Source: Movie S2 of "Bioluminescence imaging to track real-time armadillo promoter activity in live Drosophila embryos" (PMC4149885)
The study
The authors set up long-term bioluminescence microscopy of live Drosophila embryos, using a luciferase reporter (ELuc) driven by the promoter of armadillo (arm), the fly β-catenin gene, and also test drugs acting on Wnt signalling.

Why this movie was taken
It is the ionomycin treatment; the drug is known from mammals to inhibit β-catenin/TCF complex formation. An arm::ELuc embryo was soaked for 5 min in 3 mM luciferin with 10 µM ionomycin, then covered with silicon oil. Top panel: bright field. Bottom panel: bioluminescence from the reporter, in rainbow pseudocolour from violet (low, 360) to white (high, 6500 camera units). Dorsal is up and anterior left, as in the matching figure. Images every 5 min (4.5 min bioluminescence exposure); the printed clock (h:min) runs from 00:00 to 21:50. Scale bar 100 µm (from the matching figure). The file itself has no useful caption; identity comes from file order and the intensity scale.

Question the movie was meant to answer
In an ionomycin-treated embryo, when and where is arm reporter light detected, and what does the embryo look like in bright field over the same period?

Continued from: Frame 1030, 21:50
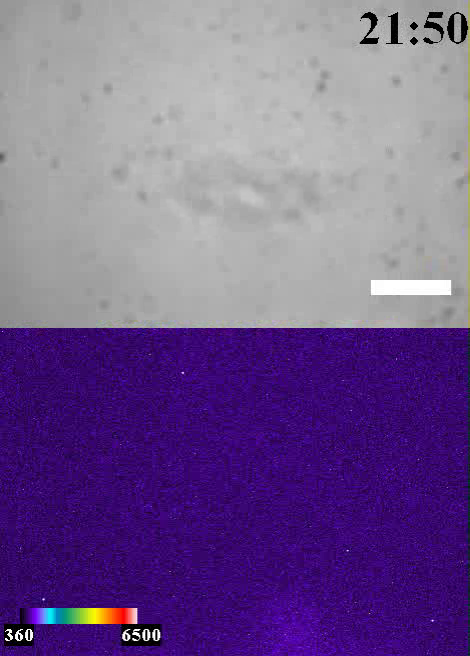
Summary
The arm promoter drives ELuc, whose light also needs luciferin, ATP and oxygen. The signal therefore reports reporter output, not Armadillo protein location or Wnt activity. The ionomycin-treated embryo, probably a syncytial blastoderm with pole cells at the start, cellularised around its yolk (00:20–01:20), formed a probable cephalic furrow at 01:25 and extended its germ band. It probably retracted its germ band after 05:30, showed segment-like blocks by 08:15, then gathered its yolk into a compact mid-body mass, probably as the midgut enclosed it. Apart from a dim whole-embryo glow around 01:00 and a very weak mid-body light around 07:00, it stayed dark until about 13:00–13:45. Light then grew at mid-body, jumped in a posterior-ventral lobe at 14:45, rose behind the yolk, saturated by 16:05 and fluctuated as the tissues moved. The head lit abruptly at 18:50, just before it emerged from the shell at 19:00. Muscle contractions probably drove the struggle that followed, while nearly the whole body saturated by 20:45. The larva, probably still dragging some shell, left the field by 21:50. Stages are inferred from form and timing.

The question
This movie answers the question partly. When and roughly where light appears is clear: almost none at 11:00, a faint mid-body glow at 13:45, a strong source behind the yolk plus a posterior-ventral lobe at 18:45, the head at 18:50, and most of the body at 20:45. Bright field shows continuing development (00:00–18:45), hatching movements from 19:00, and an empty field at 21:50. Tissue identity is uncertain because light scatters, and saturation hides late levels. This movie alone cannot say whether ionomycin changed arm expression or blocked β-catenin/TCF. The two embryos of Movie S1, whose treatment the file does not state, reach 1,000 units above background about 6.5 hours after the cephalic furrow, against 13.5 hours here, yet hatch after a similar time. That suggests a delay, but drug and luciferin entry are unmeasured and numbers are tiny.

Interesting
1. The head lights within one exposure, ten minutes before it emerges, with droplets outside the tip at 18:55. An embryo in Movie S1 does likewise, so the event goes with hatching. Eggshell opening may have let oxygen or fluid reach ELuc already made. I am moderately confident that supply, not transcription, caused this step. Puncturing shells at matched ages under controlled oxygen, with a constitutive luciferase, would test it.

2. Light stays concentrated behind the yolk for hours, and no midgut constriction is resolved, whereas a Movie S1 embryo shows three chambers. In other work Wingless makes the middle constriction through a calcium pulse (PMC11977022), so ionomycin could act there; the view may simply hide it. Staining the gut for ELuc and visceral mesoderm in treated and untreated embryos would show both.

3. A dim, whole-embryo glow rises from 00:15, peaks near 01:00 and is gone by 02:00, during cellularisation and early gastrulation. Movie S1 embryos show it too, about four times brighter and peaking later, so it is probably linked to stage. Confidence about its source is low. Reciprocal crosses, plus reporter-free embryos given luciferin, would distinguish maternal from zygotic ELuc and from non-reporter light.

